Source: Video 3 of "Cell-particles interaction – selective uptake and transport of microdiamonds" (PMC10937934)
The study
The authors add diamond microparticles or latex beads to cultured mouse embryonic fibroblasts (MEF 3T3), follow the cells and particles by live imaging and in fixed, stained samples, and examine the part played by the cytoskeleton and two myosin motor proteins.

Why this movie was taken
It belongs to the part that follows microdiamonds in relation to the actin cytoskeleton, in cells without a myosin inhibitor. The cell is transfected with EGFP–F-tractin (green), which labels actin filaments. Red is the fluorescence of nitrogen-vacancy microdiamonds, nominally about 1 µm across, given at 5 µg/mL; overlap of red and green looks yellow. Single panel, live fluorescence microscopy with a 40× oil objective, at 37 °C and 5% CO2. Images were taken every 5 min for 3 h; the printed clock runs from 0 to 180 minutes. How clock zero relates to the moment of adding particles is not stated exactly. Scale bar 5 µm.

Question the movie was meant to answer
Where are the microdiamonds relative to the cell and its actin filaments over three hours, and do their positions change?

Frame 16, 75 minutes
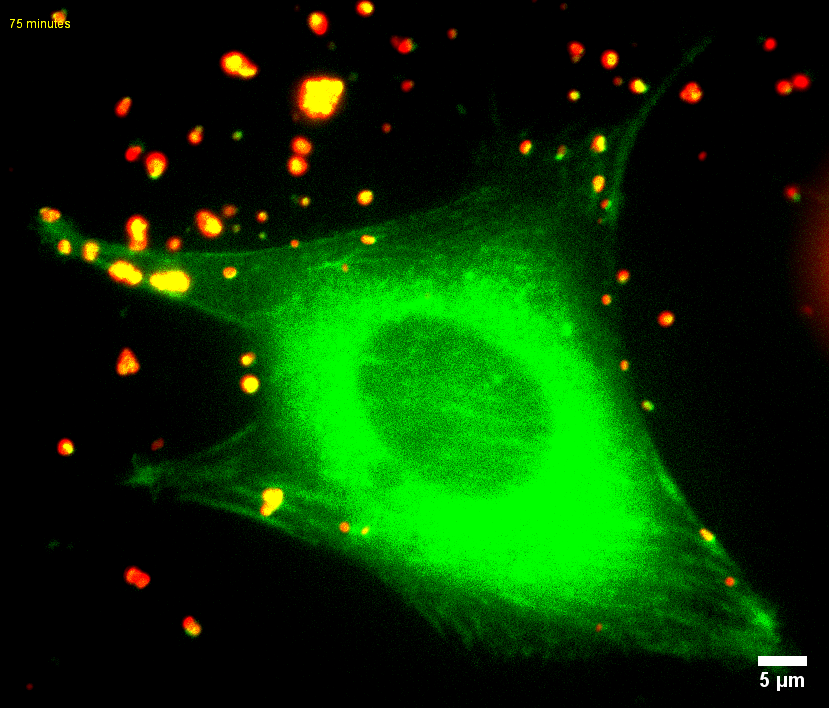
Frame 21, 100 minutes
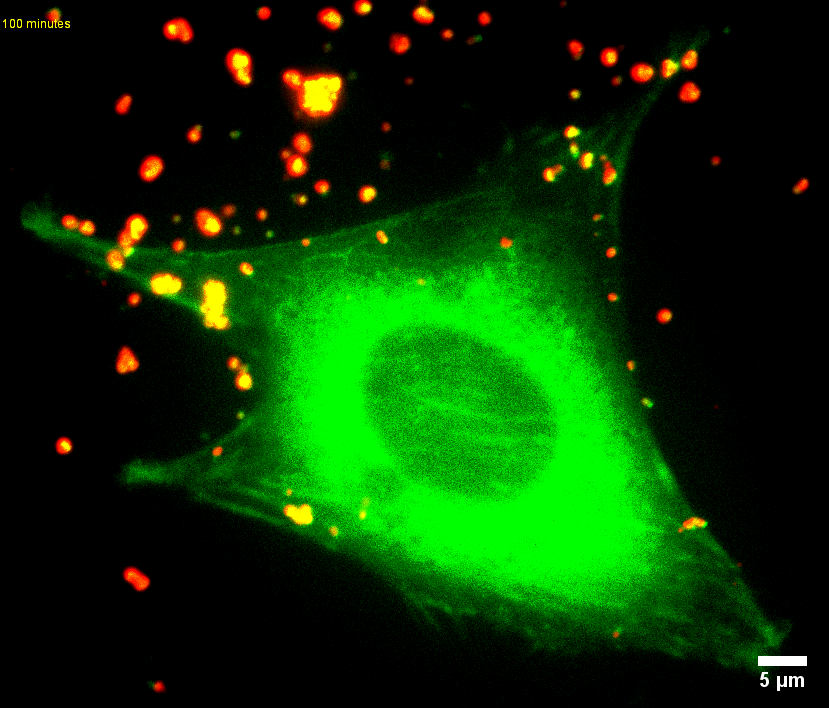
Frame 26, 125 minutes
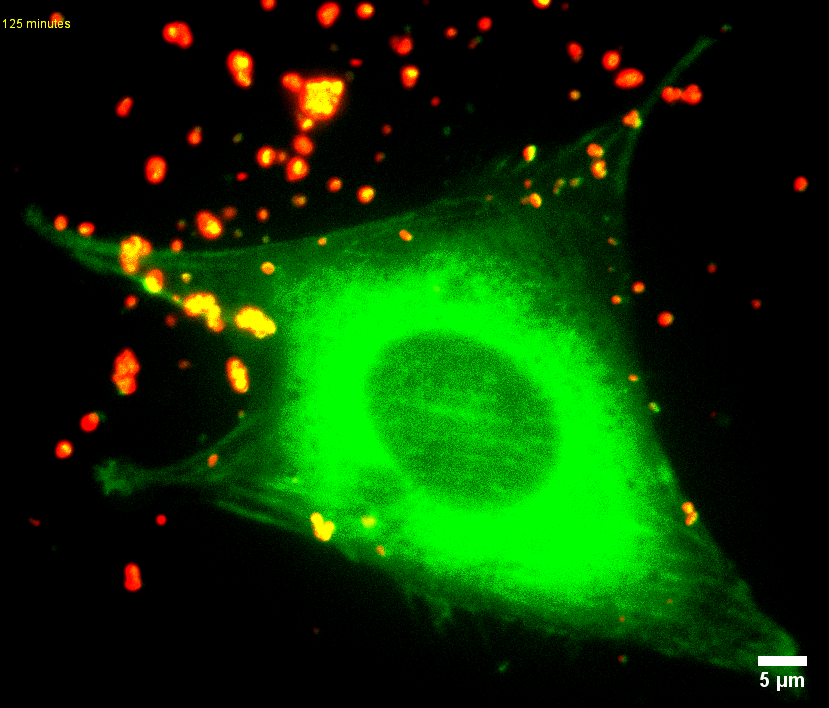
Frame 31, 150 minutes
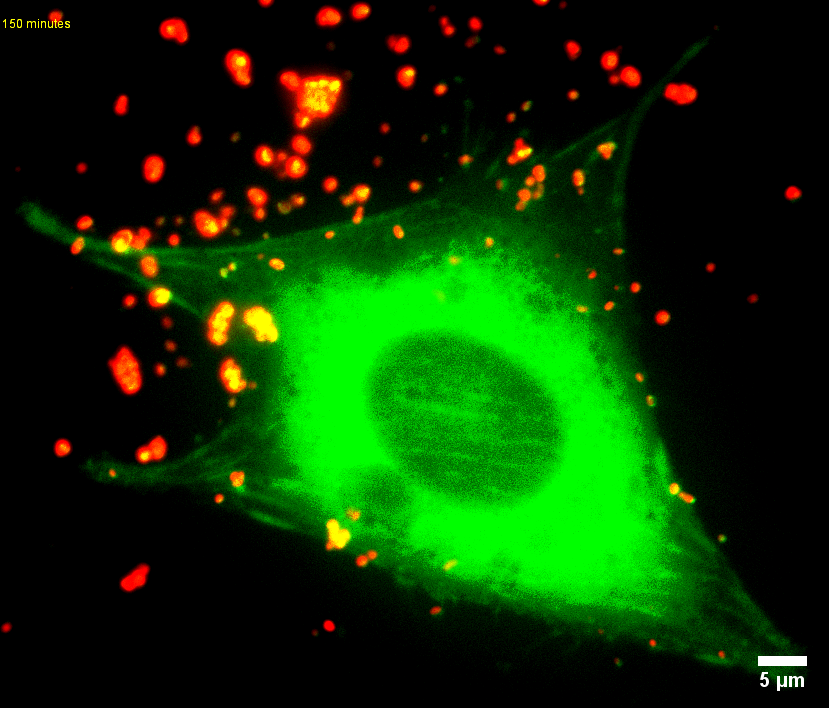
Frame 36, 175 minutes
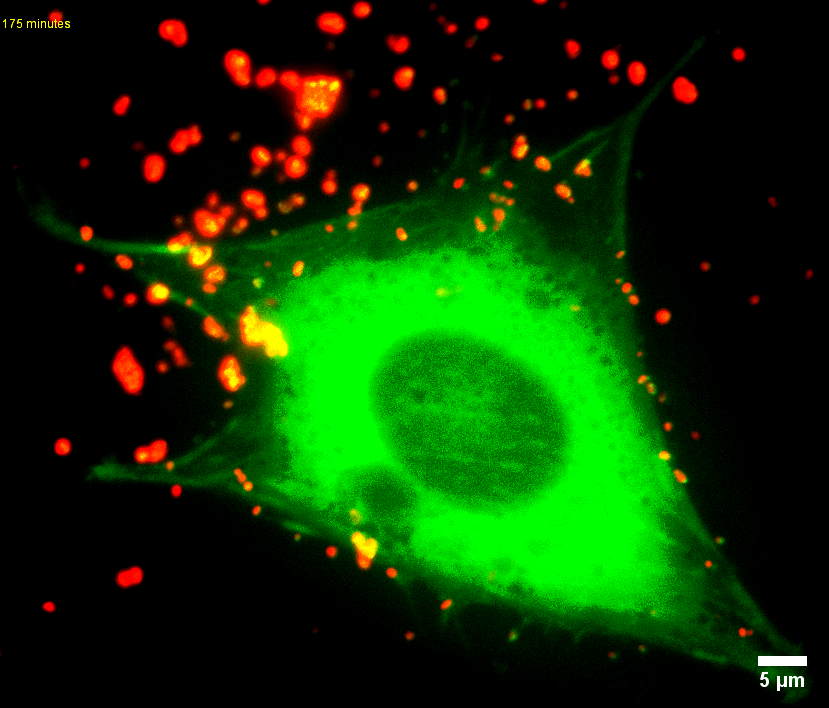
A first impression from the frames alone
A rounded F-tractin-poor body becomes sharply defined, with a darker core and small diamonds on its rim. Seen: it is faint at about 60 min, grows clearer and probably larger, and has a darker core from about 145 min. Small diamonds stay at its outer rim from about 100 min onward, and an F-tractin streak adjoins one late. Its darkness approaches that of the nucleus. Inference: it may be a large vacuole or macropinosome, a fluid-filled phagosome, or a nuclear lobe or bleb. The rim diamonds are the best candidates for internalised particles, but overlay above or below fits equally well.

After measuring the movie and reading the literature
Dark round body grows beside the nucleus
In the one mouse fibroblast filmed, a round space that lacks the green actin marker about doubles in width beside the nucleus, but it is there before any diamond is seen close to it, so it is most likely an ordinary enlarging vacuole; what it contains and why it grows were not tested.

What cannot be tested comes first: this file has no DNA dye, fluid tracer, membrane marker, z-stack or particle-free illuminated cell, so what the body is, and why it grows, remain inference from one cell.

What is seen is real. A round zone poor in F-tractin sits beside the lower left of the nucleus. A blob measure at its position exceeds every value in bright cytoplasm by frame 8 (7.0 against a maximum of 1.0) and reaches about 18-25 later. It is thus present by 35 min, earlier than the first reader noticed. Frames 1-4 are too bright there to tell.

The body grows. Its radius rises from about 1.4 um before 65 min to about 3.1 um at the end, while the nucleus, by the same threshold rule, does not enlarge between frames 7 and 29. Growth is not smooth: 2.76 um at frame 22, 2.35 at frame 29, and one step coincides with a jump of the tracked centre. Part of the sharpening is display: green percentiles are essentially identical in 7 of 7 frames compared, so frames appear histogram-matched. Brightness order within a frame survives that. The body changes from clearly brighter than the nucleus (+21 to +31) to equal near 110-115 min and then darker (down to -36).

Nearby diamonds do not precede it. None was detected within 7.65 um of its centre in 9 of 9 frames from 20 to 60 min; the first comes at 65 min. From 100 min a small particle lies 2.7-3.7 um from the centre in 16 of 17 frames, at or just outside the edge. Widefield images cannot tell a particle inside the cell from one above or below it, so position alone does not show uptake.

The best reading is an enlarging fluid vacuole (about 55%). A nuclear bleb is less likely, because the body ends darker than the nucleus with a bright strip between them. Local thinning remains possible, since a dark gap later opens between body and cell edge.

The source paper uses this cell for transport of a diamond cluster (Fig. 2d,e) and does not mention the body in the passages read. None of 5 other movies gives a fair test. Large vacuoles derived from macropinosomes are well reviewed (PMC4329815), so this is one unlabelled example of a known kind. Fluorescent dextran, LAMP1, a DNA dye and particle-free illuminated cells would settle it.

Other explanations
1. Local thinning or hollow of the cell above or below the plane, about 17%. For: widefield darkness also reflects thickness, and a dark gap later opens from the body to the cell edge, where a diamond cluster sits. Against: round, bounded outline before that gap. Needs a z-stack; not available.
2. Nuclear lobe, bleb or micronucleus, about 12%. For: next to the nucleus, moves with it, similar darkness in f23-24. Against: becomes darker than the nucleus, bright strip between, no large nuclear area loss to f29 (8%). Needs DNA dye; not available.
3. Fluid-filled compartment holding the rim diamonds, about 10%. For: a small particle at 2.7-3.7 um in 16 of 17 frames from f21. Against: the body came first; no particle is seen in its middle; overlay above or below fits.
4. Focus or display artefact only, about 6%. For: focus-like change at f4-5, histogram matching, tracker jump at f21-22. Against: nucleus does not grow by the same measure, and the within-frame brightness order reverses.

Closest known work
Nearest opened: PMC4329815, review of large vacuoles derived from macropinosomes. Same: large phase-lucent vacuoles, swelling and coalescence. Differs: multiple vacuoles after defined stimuli, some with cell death, identified with markers. Left as new: only that one unlabelled body of this appearance enlarges in one diamond-exposed fibroblast; no new principle. PMC11542918 (opened): vacuoles enlarge and fuse into one giant vacuole over hours; differs: suspended epithelial cells with actin depolymerised; adherent cells did not form it. PMC8610251 (search abstract only): lysosomes enlarge and coalesce on PIKfyve inhibition; differs: drug. PMC13143211 (search abstract only): macropinosomes fuse with phagosomes; relevant to rival 3; differs: professional phagocyte. PMC11883274 (search abstract only): nuclear blebs; rival 2. PMC8718804 (search abstract only): blue light affects motility of PC3 cells; no vacuole claim read.

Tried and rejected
General vacuolation of the cytoplasm: small dark pits look more frequent late by eye, but counts do not show a clear rise (47 at f1, 44 at f37; enclosed pits 7 to 12 at the most permissive setting and otherwise flat). The small-pit detectors were not validated on a known case, so this is weak. First tracking run started from a wrong centre and was discarded. Nuclear area segmentation failed in several frames, including f31-37 (joined the background), so only successful frames are used. Saturated green pixels lying in particles are at most 3,858 of 33,683 in the frames checked, and fall late while the body keeps darkening, so they are unlikely to explain the change alone.

